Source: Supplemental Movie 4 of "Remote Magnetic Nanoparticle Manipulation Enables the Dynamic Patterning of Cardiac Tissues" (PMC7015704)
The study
The authors load human induced pluripotent stem cell-derived cardiomyocytes with 20 nm iron-oxide nanoparticles carrying an antibody to the surface protein SIRPA, mix the cells into liquid collagen type I (2 mg/mL), and let the gel set with or without permanent magnets nearby. They then examine the structure and function of the constructs.

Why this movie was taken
It is the control. The cardiomyocytes carry the nanoparticles, but no magnetic field was applied during gelation. A companion movie shows a construct made over a ring magnet. The view is a single grey-scale panel, apparently transmitted light (bright-field), with no fluorescent marker; the supplement's list of movies does not state the imaging mode. Only part of the construct seems to be in view. No clock or scale bar is visible in the frames supplied; frame interval, playback speed and exact age of the construct are not given. The file has 140 frames, about 74 of them distinct, so some are repeats.

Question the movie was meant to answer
Does the labelled control construct show any mechanical activity, and if so, how is it distributed over the field and over time?

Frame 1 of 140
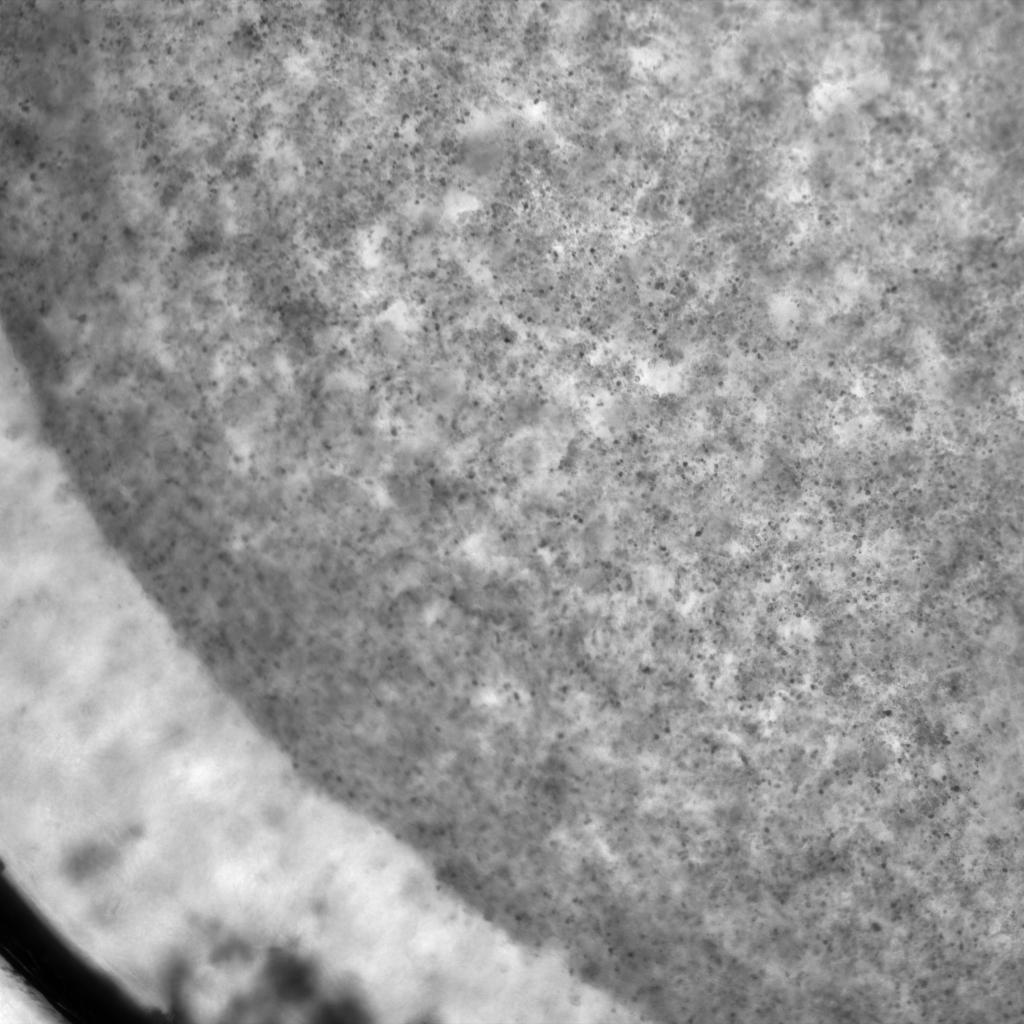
The construct is a small engineered heart tissue: human iPSC-derived cardiomyocytes held in a collagen I network, with iron-oxide nanoparticles attached through antibody to SIRPA on the cell surface. In other preparations, such immature cardiomyocytes fire spontaneously. Each action potential admits calcium, which triggers further release from the sarcoplasmic reticulum and makes the sarcomeres shorten. Adhesions pass that force to the collagen, and gap junctions, where cells touch, spread the excitation. This control gelled without a magnet, so no field drew the cells into a pattern. The movie asks whether they contract, and whether they do so as isolated cells, local clusters or one coupled sheet.

The cells appear to be spread through the whole visible gel, as dense dark grains mixed with blurred material at other depths and paler, probably cell-poor patches. They show no obvious ring, band or common alignment, as expected without a field, although individual grains could also be debris or particle aggregates. The construct ends at a smooth, darker curved rim, separated from what is probably the dish or well wall by a clear gap; cells may have compacted the gel away from it, but casting could also leave this space. A single frame cannot distinguish rest from contraction, so this is only the reference position.

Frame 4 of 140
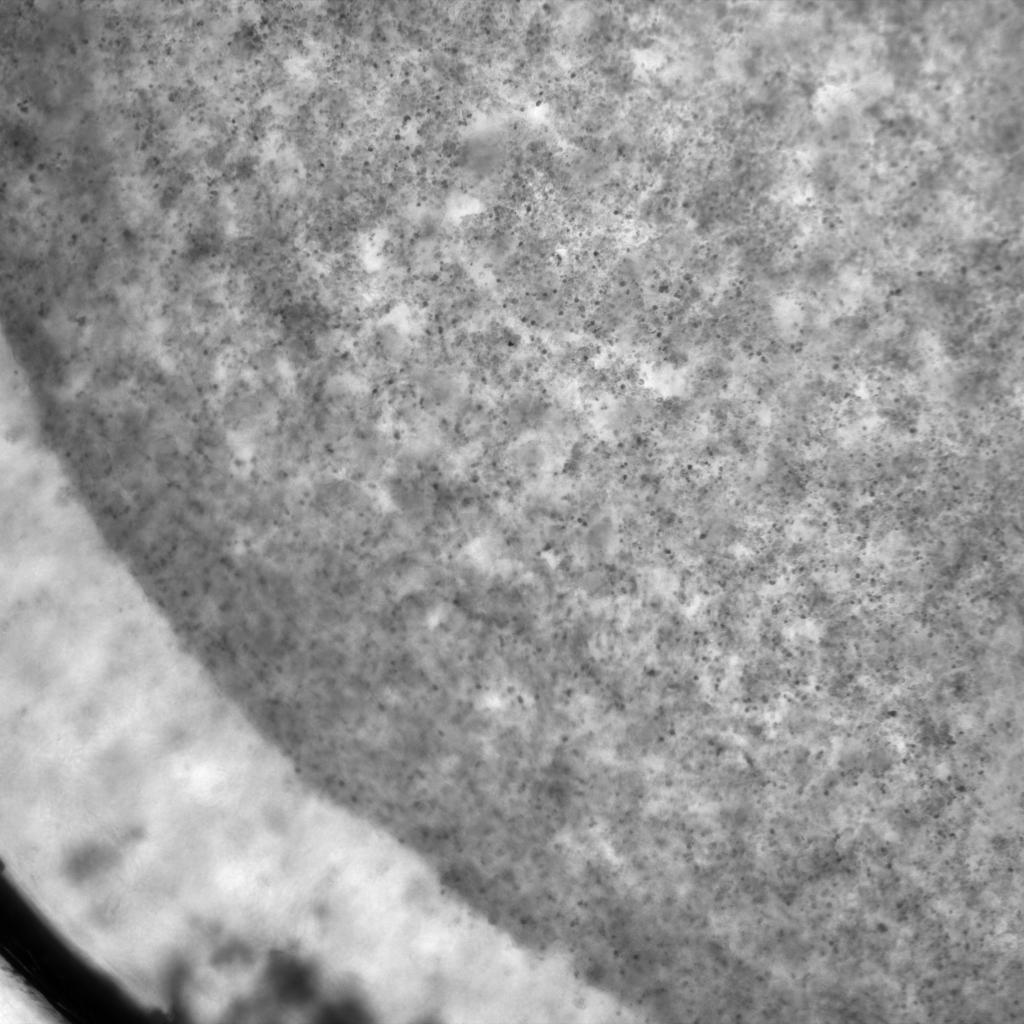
The construct is mechanically active, and its parts are already at different stages of the same movement. Gel near the upper rim slides along the rim, away from its upper end, until about frame 3, then starts to turn back. Tissue in the lower interior and on the deep far side is still moving away from the rim at frame 4. The rim moves with its neighbouring gel, whereas the probable well wall stays put, which rules out movement of the stage or camera.

Gel near the upper rim gains area over these frames while deeper gel is still losing it, by roughly 1%. Unequal area change means real strain inside the tissue, as expected if calcium-triggered sarcomere shortening loads the collagen through adhesions in some regions while others let go. Moving together does not prove that every cell fires, because contracting cells can drag quiet neighbours. A return to the starting position, then repetition, would establish beating and distinguish it from slow drift of the gel.

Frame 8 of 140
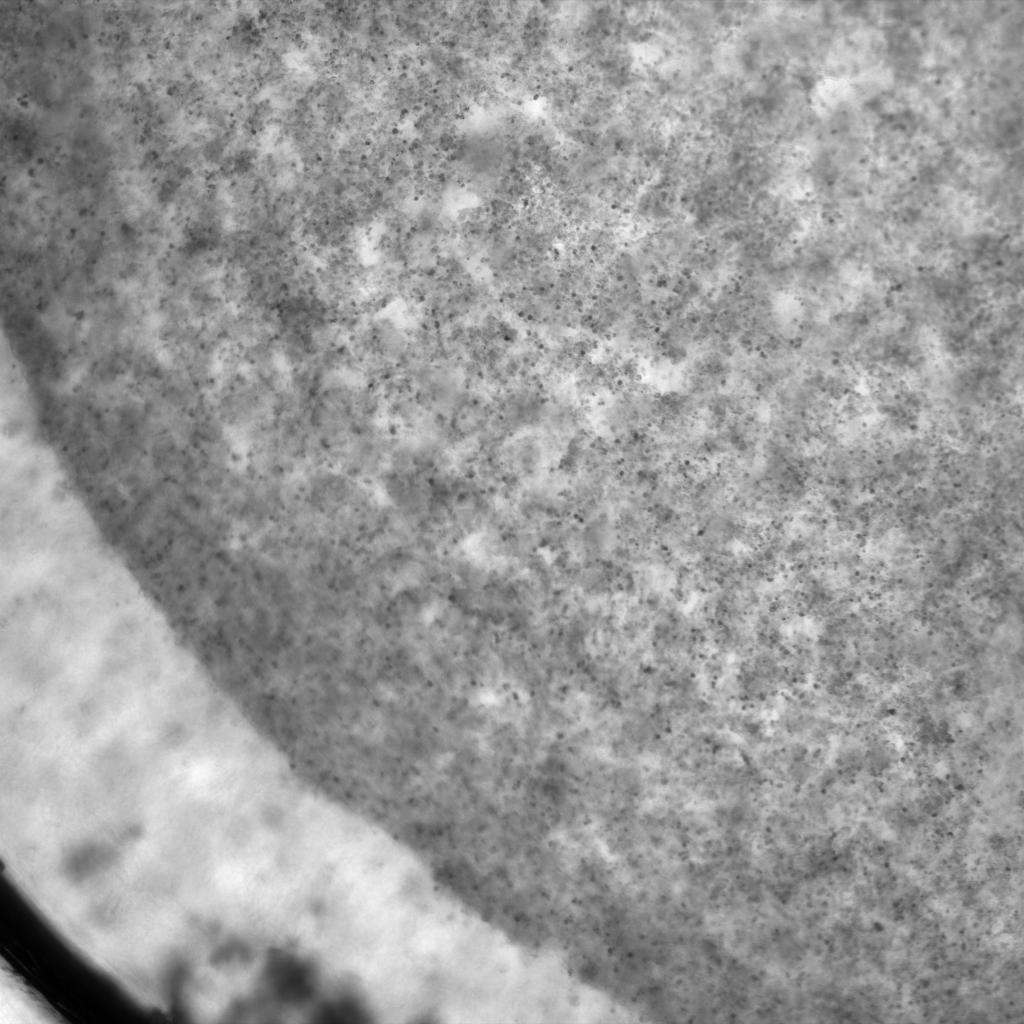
The construct as a whole lengthens, probably relaxing. Gel near the upper rim and in the upper interior slides back along the rim toward its upper end, covering about 0.7% of the field's width in steady steps, and nearly stops at frame 8. The rim travels with it. The lower interior reaches its own turning point a frame or two later than the upper gel did, and deep tissue on the far side swings away from the rim until about frame 6 before turning back. The visible tissue gains about 1.5% in area between its smallest and largest states, while the wall stays fixed.

On this reading calcium is cleared by SERCA and the sodium-calcium exchanger, cross-bridges detach and the stretched collagen recoils. The release is not simultaneous: gel near the upper rim is largest at about frame 5 and is already shortening again by frame 8, when deep tissue is only finishing its expansion. A full beat is not yet established.

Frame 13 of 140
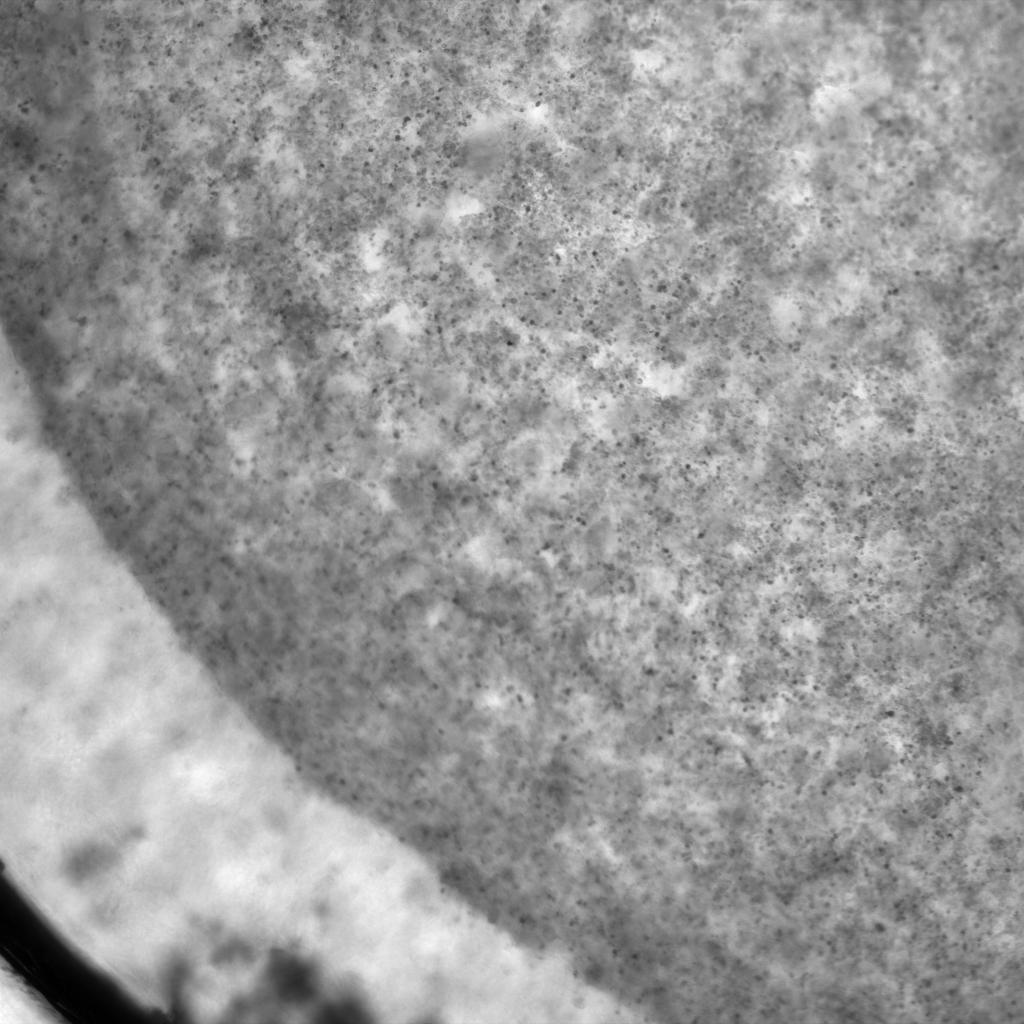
The construct contracts, closing its first full cycle. Gel in the upper interior turns at about frame 8 and slides back along the rim, away from its upper end, until about frame 13. Outward and return strokes each take about five frames, with no long pause, so neither is clearly the faster. The rim and the lower interior move as far as the upper gel; only the wall is still. The visible tissue loses about 1.5% of its area, and reaches its smallest at frame 12.

Shortening does not happen everywhere at once. Gel near the upper rim is most shortened at about frame 10, the centre at 12, deeper tissue at 13, and the far side is still shortening then. This is a wave of contraction crossing the field, probably because excitation spreads from cell to cell, each cell's calcium rise then engaging its cross-bridges. Elastic drag alone should move neighbours almost in step, although slow, viscous collagen could add some delay. One cycle does not show rhythm.

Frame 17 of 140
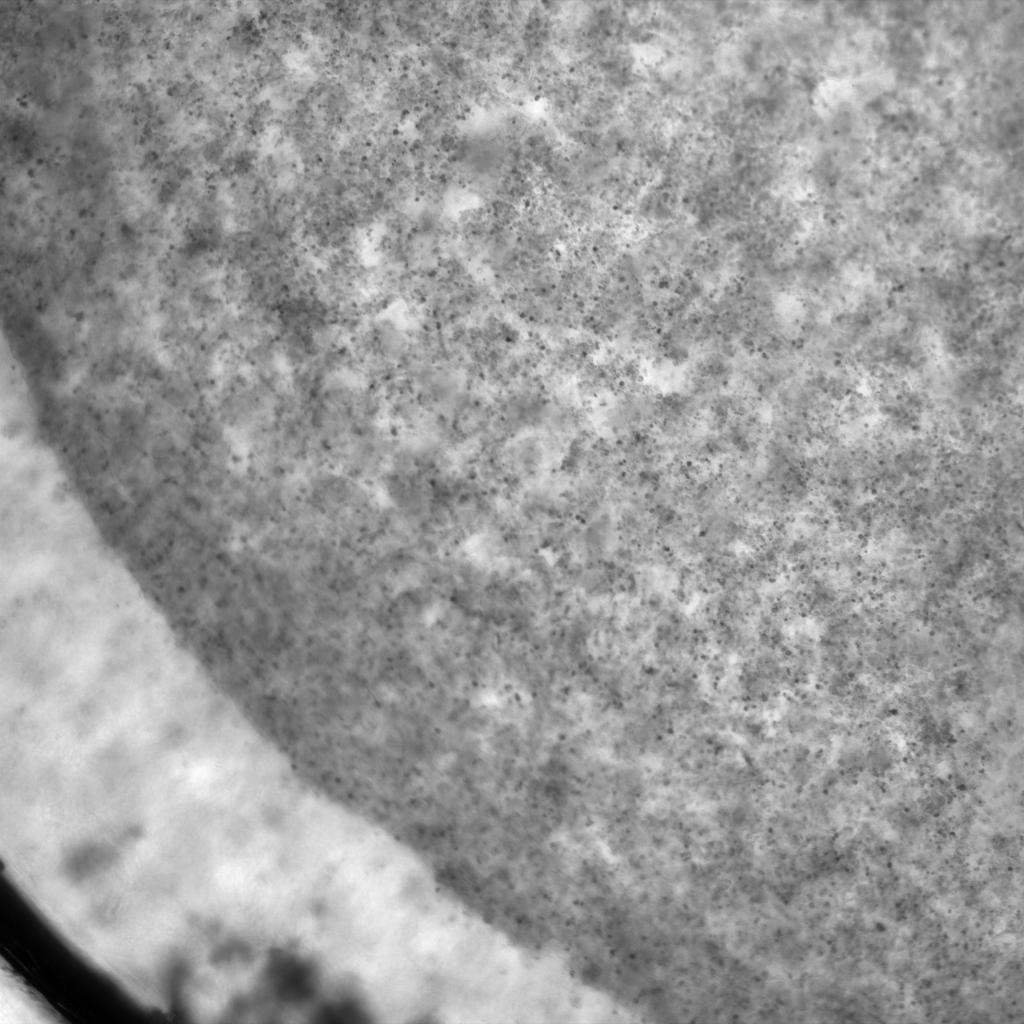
The construct relaxes again. The upper interior scarcely moves at first, then slides back toward the upper end of the rim, mostly over frames 14 to 17, and the rim goes with it. The visible tissue regains the area it lost, and is near its largest at frame 17. The lower interior holds its far position until about frame 15 before it turns, so it looks quieter only because it is at a later stage. The wall stays fixed.

The order across the tissue repeats. Gel near the upper rim has re-lengthened by about frame 15 and then begins to shorten, while the far deep side is most shortened at about 14 and is still lengthening at 17. So calcium is probably already rising near the upper rim while deeper cells are still clearing theirs. The repeated direction strengthens the case for beating, but this second excursion is incomplete. No interval of rest is seen between the end of contraction and the start of relaxation.

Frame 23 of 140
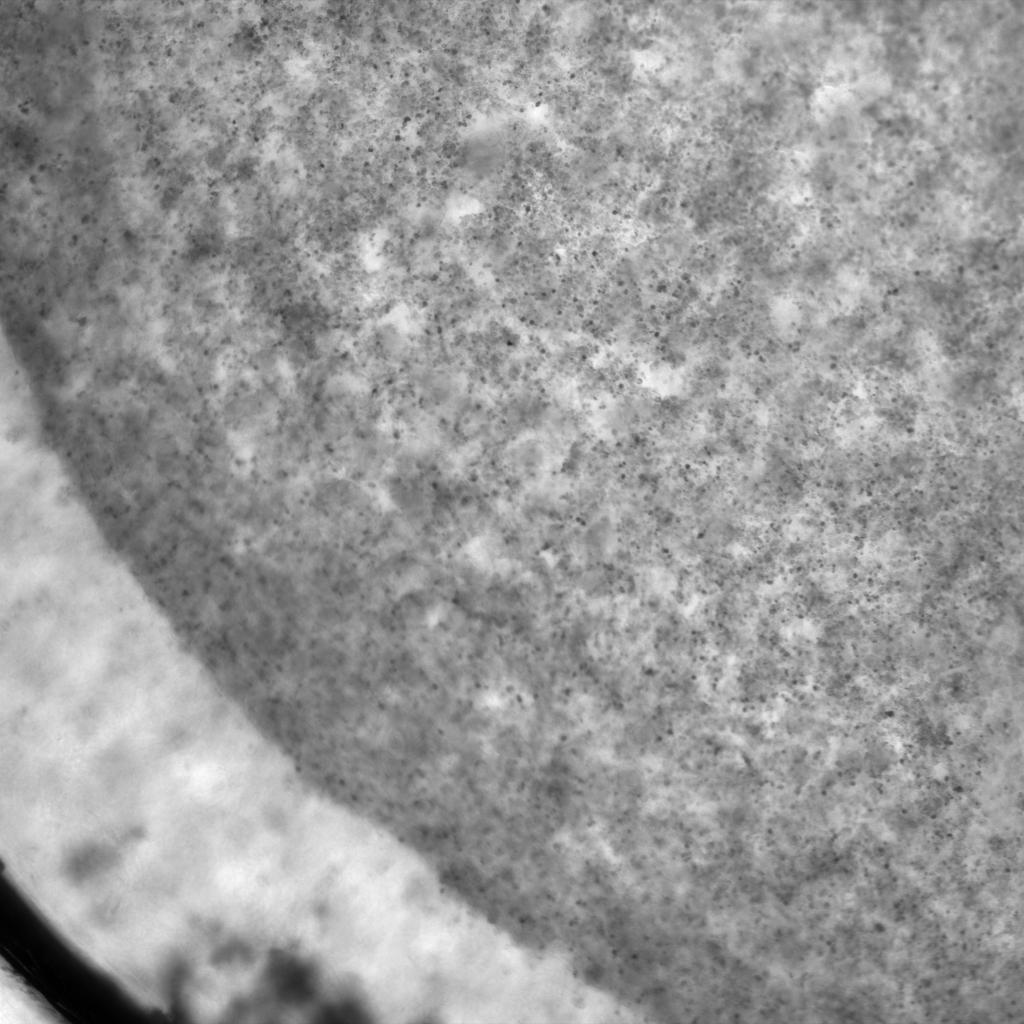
The construct contracts again, completing a second cycle. The upper interior turns at about frame 18 and slides steadily along the rim, away from its upper end, until about 23. Deep tissue on the far side swings toward the rim until about 21, then turns back. Gel from two sides therefore converges, and the visible tissue again loses about 1.5% of its area, reaching its smallest near frame 22. The rim and lower interior take part fully; the wall does not move.

Loss of area with convergence favours active shortening, probably as a fresh calcium rise engages cross-bridges and the cells pull through the shared collagen. The strokes begin 10 frames apart, a first hint of rhythm, though the frame interval is unknown and no rate follows. The order is as before: most shortened near the upper rim at about frame 20, at the centre at 22, deeper at 23. A repeated delay in one direction fits a spreading excitation better than one simultaneous contraction.

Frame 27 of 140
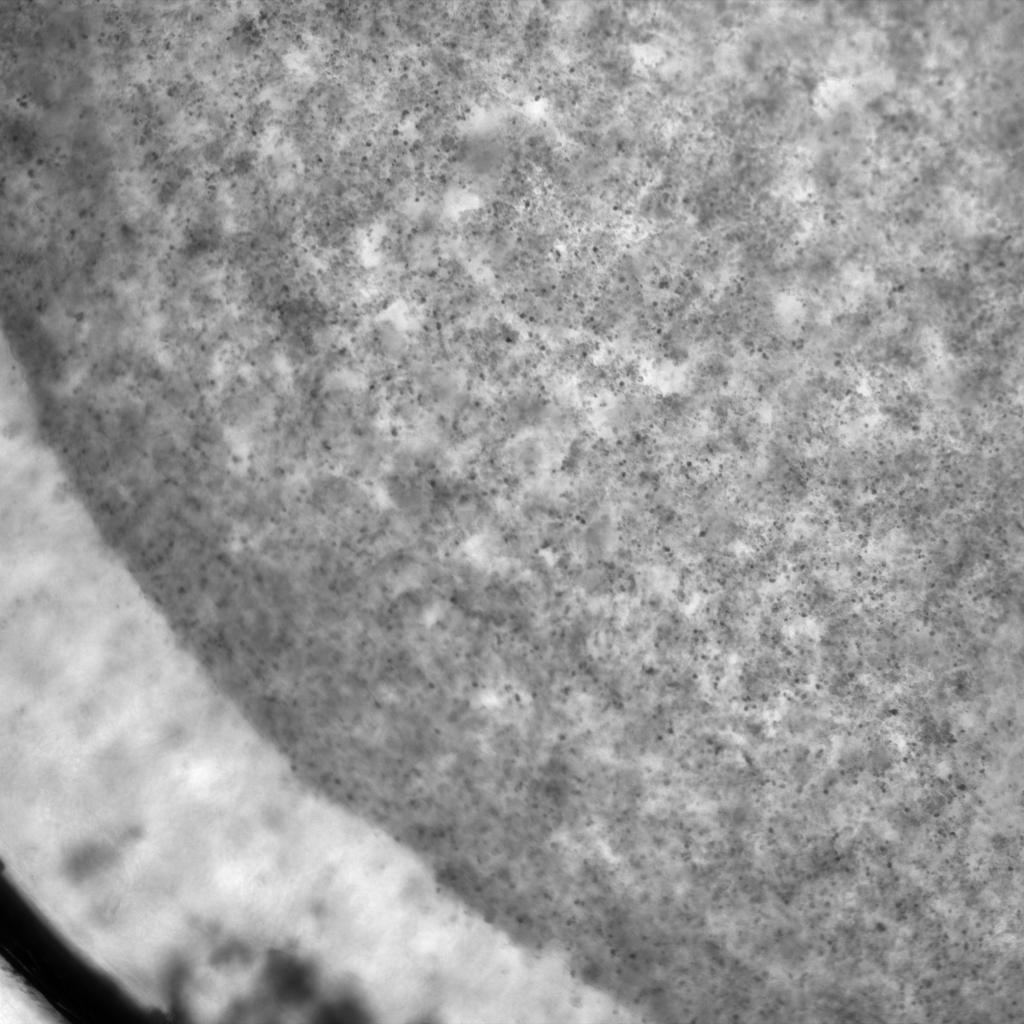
The construct relaxes again: gel that converged now spreads apart. The upper interior slides back toward the upper end of the rim from frame 23 to 27, while deep tissue on the far side swings away from the rim until about 26. The visible tissue regains its area almost completely. The lower interior carries on away from the rim to about frame 25 and then turns, so its net change is small although it is moving. The rim follows the gel beside it and the wall is still.

Opposed movement on two sides with a gain in area fits release of contractile tissue better than gel drift. Underneath, calcium is presumably falling and cross-bridges detaching, so the strained collagen recoils. The upper gel takes as long to go back as it took to come, so speed alone would not tell relaxation from contraction; the area change does. Near the upper rim the tissue is already shortening again by frame 27, ahead of the rest, so the next wave has begun.

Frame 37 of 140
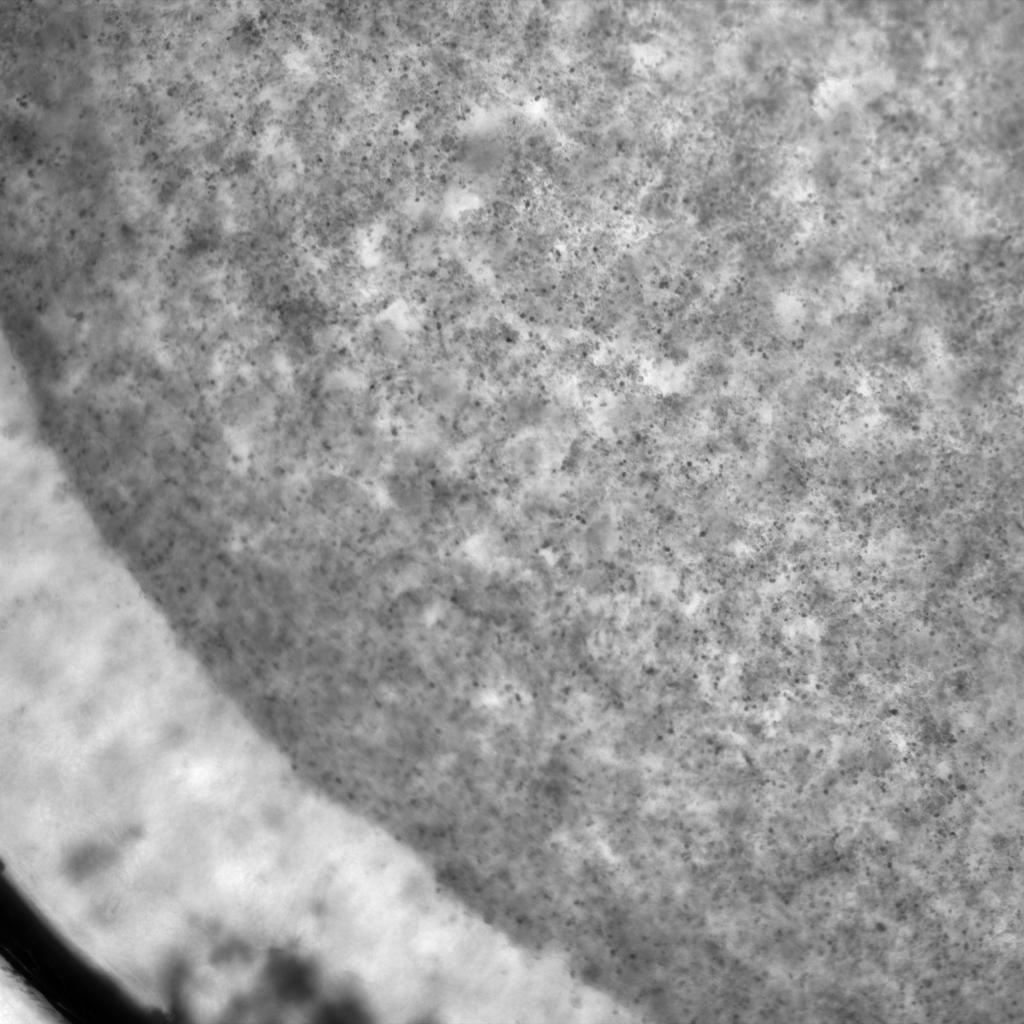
The construct completes its third relaxation, contracts and relaxes again, so the beating now looks rhythmic. The upper interior reaches the end of its outward slide at about frame 28, returns by 33 and is well on its way out again by 37. The visible tissue is largest near frame 27, smallest near 32 and largest again near 37, a cycle of 10 frames like the earlier ones. The wall stays still while the whole tissue, rim included, moves.

Regular spacing suggests a repeating trigger. In other iPSC-cardiomyocytes this comes from spontaneous depolarisation driven by pacemaker current and rhythmic calcium release, but a wave circulating through the tissue, or outside pacing, could also produce it. At frame 37 the tissue lies almost exactly where it did at 27, so the collagen recoils elastically with no lasting drift. The contraction again runs from the upper rim toward the deep far side, taking about four frames, or some four-tenths of a beat. Where it starts is probably outside this view.

